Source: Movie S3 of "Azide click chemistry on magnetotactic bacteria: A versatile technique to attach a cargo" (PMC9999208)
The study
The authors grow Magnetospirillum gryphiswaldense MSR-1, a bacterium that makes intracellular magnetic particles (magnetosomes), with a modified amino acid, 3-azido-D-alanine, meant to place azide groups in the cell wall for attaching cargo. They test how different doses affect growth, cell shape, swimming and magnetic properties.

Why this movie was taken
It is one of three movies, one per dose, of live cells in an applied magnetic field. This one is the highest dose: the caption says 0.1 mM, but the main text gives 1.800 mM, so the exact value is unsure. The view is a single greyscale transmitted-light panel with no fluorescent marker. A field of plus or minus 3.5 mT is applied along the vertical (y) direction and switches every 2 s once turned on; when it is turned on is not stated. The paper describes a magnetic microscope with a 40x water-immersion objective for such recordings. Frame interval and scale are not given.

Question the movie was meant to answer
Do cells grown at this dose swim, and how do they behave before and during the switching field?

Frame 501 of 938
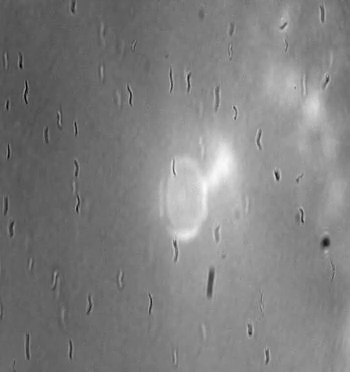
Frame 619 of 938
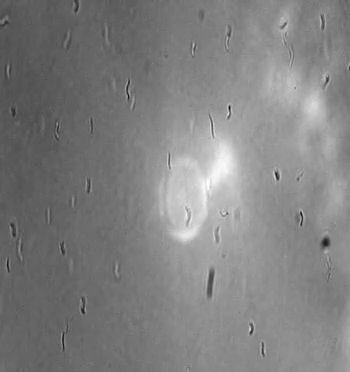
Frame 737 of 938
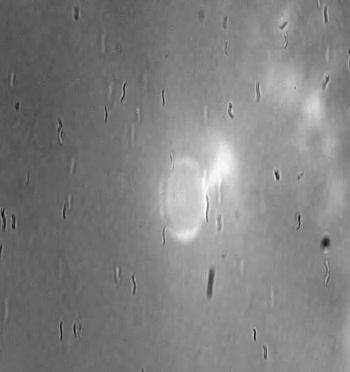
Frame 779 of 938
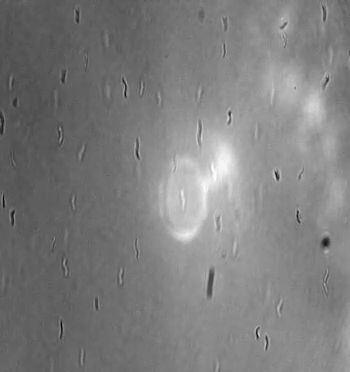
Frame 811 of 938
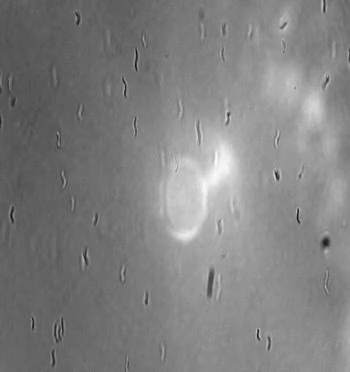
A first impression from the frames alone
A minority of swimmers go against the majority and stay opposed after turning over. Seen in the earlier close tracking: one cell above the oval climbs while most descend, shortens to a dot near frame 755, then descends while others climb. Its body therefore turns, and its opposed sense is kept across the flip. Knowledge: MSR-1 has a flagellum at each pole and can reverse, so one opposed run proves little. Inference: persistence through a body turn suggests opposite magnetic polarity in a population otherwise strongly biased, which is not explained by the background.

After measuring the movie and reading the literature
Best-followed against-the-field swimmer had simply reversed direction
A few of these magnetic bacteria swim against the crowd and one stays opposed each time the field turns it over, but that cell had earlier swum with the crowd and then abruptly backed up without turning, so its opposition reflects reversed propulsion and not opposite magnetic polarity.

First, what could not be tested: flagella are invisible, oxygen and growth field were not varied, and most minority cells were seen only while opposed. The conclusion is therefore about the cells that could be followed.

The first reader saw a spirillum swimming against the crowd, turning over, and still opposing it, and suggested opposite magnetic polarity. The sighting is right; the polarity reading fails for that cell.

The field clock can be read from the cells, whose bodies turn every 77 frames. Between switches nearly all swim together. Opposed runs number 4 of 134 from frame 203 to 514 and 21 of 180 later; these are runs, not cells, so the rise is only suggestive.

The focal cell climbs to frame 745, appears end-on at 751-759, descends while others climb, and turns again near 828. It also turned near 607 and 683. It is opposed across 4 of 4 switches.

Its earlier history decides the matter. Near frame 531 it makes the same rounded U-turn as its neighbours and descends with them. At 567, in the middle of a constant-field interval, it reverses in a sharp V. Its image stays 13-18 pixels long throughout, whereas at the field-driven turns it shrinks to 3.5-4.8 pixels. A nearby faint cell is a separate line that carries on down. A second cell, upper left, shrinks to a dot on the field turn at 593-595 but reverses at 611-619 while still elongated; there the numerical extent was too noisy and the pictures carry the claim. So 2 of 2 cleanly followed cells switched without turning over, which is the first reader's own stated refutation. A third case, at 795, is ambiguous because two cells touch.

The inference is reversed flagellar drive. The field still turns such a cell, so it stays opposed until it reverses again; persistence through a turn cannot separate polarity from motor state.

Some measurements did not help: automatic angle and length missed two real turns, and turn duration gave no value for either reversal. The focal trace also passes two crossings. Two other tracks, 408 and 421, keep climbing across a switch and may be weakly magnetic. True opposite polarity is not excluded for cells seen only opposed.

Opposed runs occur in Movies S1 and S2, and reversals between switches in S2, so this is not special to the highest dose. The source paper reports U-turn times, not reversals, though the Fig. S1 image could not be opened. Run-and-reverse swimming of this strain is published (PMC4077765), as is the contrast with U-turns (PMC9365388). What is left is one cell whose reversed state outlasted four forced turns.

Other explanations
1. Fixed opposite magnetic polarity: about 2% for the focal cell, which swam with the field before 567. Not excluded for minority cells seen only opposed, such as faint 507/549.
2. Re-magnetisation: under 1%; needs a flip at constant field, and would turn the body, which is not seen.
3. Tracking swap at 567: about 4%; a second faint cell runs nearby but is a separate line continuing down.
4. Non-turning or weakly magnetic cells: fits 408 and 421, which keep climbing across a switch without a visible pause or turn; not the focal cell, which turns.
5. Flow or drift: excluded; cells move oppositely at once while stuck cells stay.
6. Oxygen change raising opposed runs late: not testable here; about 30% as contributor, and the rise itself is uncertain.

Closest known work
Nearest: PMC4077765 (passages opened): MSR-1 along field lines shows 'run and reverse', halting about 0.12 s, turning about 167 deg. Same organism and behaviour; differs in constant weak fields (0-500 uT) and an oxygen gradient.
PMC9365388 (passages opened): abrupt reversals of MSR-1, of order 0.5 per s, distinct from U-turns and independent of field. Same distinction; no switching field. Here 9 unvetted candidate between-switch turns in about 290 s of motile tracking suggest rarer reversals.
PMC13154873 (passages opened): MSR-1 polarity selected by field and oxygen; cites earlier single-cell work that unpolarised populations are not simply a mixture of north- and south-seekers; bipolar flagella. Population assays.
Popp et al. 2014 (Nat Commun 5:5398): cited there, not found by search, not opened.
PMC12442639 (passage opened): methods only.
Left as new: only that one reversed cell stayed reversed through four forced body turns.

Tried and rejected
Automatic persistence table alone: only 4 opposed tracks span a switch, 3 of them non-turning, merged with a stuck cell or identity-switched. Raw list of between-switch turns: S2 tracks 38, 127, 377 rejected on kymographs. Turn duration as discriminator: gave no value for either reversal. Image extent for cell 448: too noisy. Track 562 merges with a stuck cell. S1 too sparse for persistence. Dose comparison not attempted: one movie per dose, uncertain labels.

